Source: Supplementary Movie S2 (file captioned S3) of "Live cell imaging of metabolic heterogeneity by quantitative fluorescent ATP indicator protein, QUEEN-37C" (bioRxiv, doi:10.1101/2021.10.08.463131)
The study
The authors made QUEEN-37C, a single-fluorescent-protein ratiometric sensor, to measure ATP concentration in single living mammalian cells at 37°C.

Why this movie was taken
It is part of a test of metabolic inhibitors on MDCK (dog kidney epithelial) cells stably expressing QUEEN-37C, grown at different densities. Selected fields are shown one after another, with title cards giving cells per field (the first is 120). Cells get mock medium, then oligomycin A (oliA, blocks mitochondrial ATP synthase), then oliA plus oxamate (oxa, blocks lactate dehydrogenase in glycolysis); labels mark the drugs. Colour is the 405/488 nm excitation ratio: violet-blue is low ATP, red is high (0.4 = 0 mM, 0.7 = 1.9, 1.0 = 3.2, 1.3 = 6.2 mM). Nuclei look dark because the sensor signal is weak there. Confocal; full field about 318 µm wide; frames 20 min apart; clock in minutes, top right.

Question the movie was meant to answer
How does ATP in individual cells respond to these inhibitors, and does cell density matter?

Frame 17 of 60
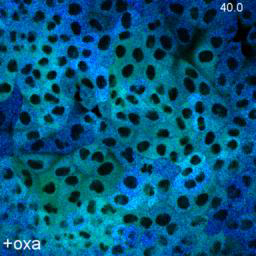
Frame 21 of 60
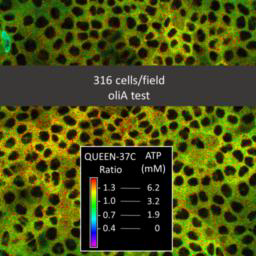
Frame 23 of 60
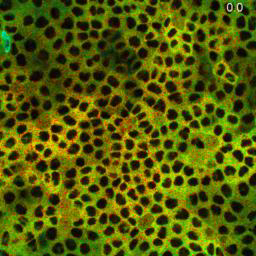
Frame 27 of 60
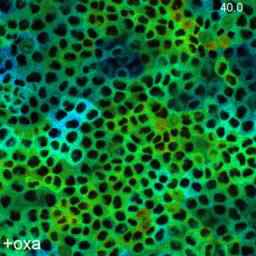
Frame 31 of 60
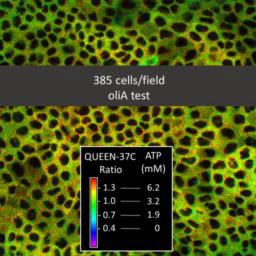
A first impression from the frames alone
Oxamate reveals sharply bounded groups of neighbours with the same ATP level. Frames show: groups that matched their surroundings under mock separate from them within one oxamate step, with borders one cell wide. Illumination cannot make such borders, and oliA erases them. Inference: neighbours may be sister cells that inherit a metabolic state, or coupled cells isolated from the next group. Sharp borders suggest little sharing of ATP or its precursors across them.

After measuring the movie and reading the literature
Inhibitor exposes sharp-edged islands of neighbouring cells
When one energy pathway is blocked in a sheet of kidney cells that had looked nearly uniform, islands of neighbouring cells settle at their own ATP level, with edges narrower than a cell in the one densely packed field where this could be measured; the authors already report these islands and offer the same two explanations, shared ancestry or signalling between neighbours.

MDCK cells keep ATP nearly uniform while both energy pathways run. Blocking lactate dehydrogenase breaks that uniformity in groups. A fixed detector finds 9, 10 and 8 islands in the 316-, 385- and 476-cell fields under oxamate, none there in mock or under both drugs, and none in the 120-, 197- and 608-cell fields. So the first reader's packed clusters are real, while the 197-cell example rests on the eye and one profile. 'Same level' is approximate: the named 316-cell cluster drifts from 0.60 to 0.73 inside.

The pattern repeats in both other movies, with oliA as well as oxamate. In Movie S1, where pixels are finer, 9 of 9 oxamate islands have mean edges of 2.8-8.0 um, against a cell spacing of 17.9 um; the same fit on a blurred image gave a median of 17.0 um. Under oliA 14 of 18 edges, or 13 of 18 by segmentation, are narrower than a cell. Mock contrast at the same sites is small in all 27, which argues against illumination. An earlier statistical test of steps did not survive its mock control in the oxamate field and is set aside.

Ranks hold during exposure (r 0.93 oxamate, 0.89 oliA), and all 27 islands keep their sign, but only 6 of 9 and 14 of 18 keep over half their contrast after about 10 min. Cell size and packing explain 10-12% of the variance.

The cause is untested. Shared ancestry, local signalling and coupled compartments remain, and a four-nucleus block with no visible internal border could be one multinucleate cell. Coupling is weakest: the authors say MDCK II lacks gap junctions, and independent dye transfer reaches about 1.8 cells at rest. Heritable glycolytic state is known in breast cancer cells. Little sharing across edges is a possible reading, not a measurement. OliA does remove the islands from view, but it puts cells at the sensor floor at acidic pH.

The source paper already has the finding: islands, a correlation length of about 50 um with shuffled controls (Fig. 5), daughters or junctional signalling as causes, and gap junctions discussed. Figs S3 and S4 could not be viewed. Inhibition revealing hidden metabolic domains is also published for the fly wing disc. What is left is narrow: edge width in one oxamate field and partial persistence. The next experiment is a two-colour mixed MDCK sheet tracked before repeated oxamate.

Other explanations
1. Signalling or shared microenvironment (about 40%). For: the authors' mES mixing. Against: edges under a cell wide need a discrete rule. Not tested in MDCK.

2. Gap-junction compartments (about 10%). For: near-equal level inside, step at the edge. Against: authors say MDCK II lacks gap junctions; MDCK-II dye transfer at rest stains about 1.8 cells per injection, below the 4-17 cells per island.

3. Multinucleate cells. The four-nucleus block shows no internal border, so cannot be excluded there; unlikely for islands of ten or more.

4. Cell size/density: 10-12% of variance.

5. Illumination, focus, colour map. Against: same sites nearly flat in mock, 27 of 27 in Movie S1. The map does exaggerate green-cyan steps.

6. pH: paper finds above 7.0 with one drug and negligible effect; not measured per island.

7. Uneven drug arrival. Against: ranks stable. For: some contrast fades (slopes 0.71, 0.76).

'OliA erases it': islands drop 27 -> 0 and r drug against both drugs is 0.17 in Movie S1, but cells sit at the sensor floor at pH about 6.7, where it responds poorly, so this says little.

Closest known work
Nearest: source preprint 10.1101/2021.10.08.463131 (opened): same cells, drugs, islands and both explanations. Left as new: edge width and partial persistence only.

PMC9638854 (opened, passages): fly wing disc; uniform ATP, and blocking OxPhos reveals domains at compartment boundaries, weakened by adding glycolysis inhibitors. Same logic; a patterned tissue with known signalling.

PMC7900713 (opened, passages): breast cancer cells; glycolytic state inherited over one or two cycles, non-genetic, affected by crowding. No inhibitor islands in the passages read.

PMC5730373 (opened, passages): MCF10A; fluctuating AMPK responses to inhibitors; the oscillations under iodoacetate are not synchronised among cells. No islands in the passages read.

PMC8198183 (opened, passages): MDCK-II dye transfer low at rest, raised by PGE2.

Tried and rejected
My first step test is weak and is no longer used as support: neighbour differences had heavier tails than random-field surrogates under drug, but in the oxamate field the 95th/median ratio in mock (0.051/0.013) is the same 3.9 as under drug; and in the Gaussian oliA fit the median matched the null (p 0.61). The per-island edge fit replaces it. Its limits: the two frame sets share one frame; 'narrower than spacing' alone is lenient, as 5 of 9 and 9 of 18 blurred controls also pass, so the comparison of medians (4.4 against 17.0 um; 7.4 against 15.6 um) carries it; widths are averages round each island.

Also dropped: 'matched surroundings' as absolute (four-nucleus block was 1.00 against 1.06 in mock); 'same level' as exact; stable contrast for all islands. Onset timing was too coarse. A check oliA drift includes frames past the field's end and was not used. A check failed on syntax and was rerun. Supplement pages 83, 84 not viewable.

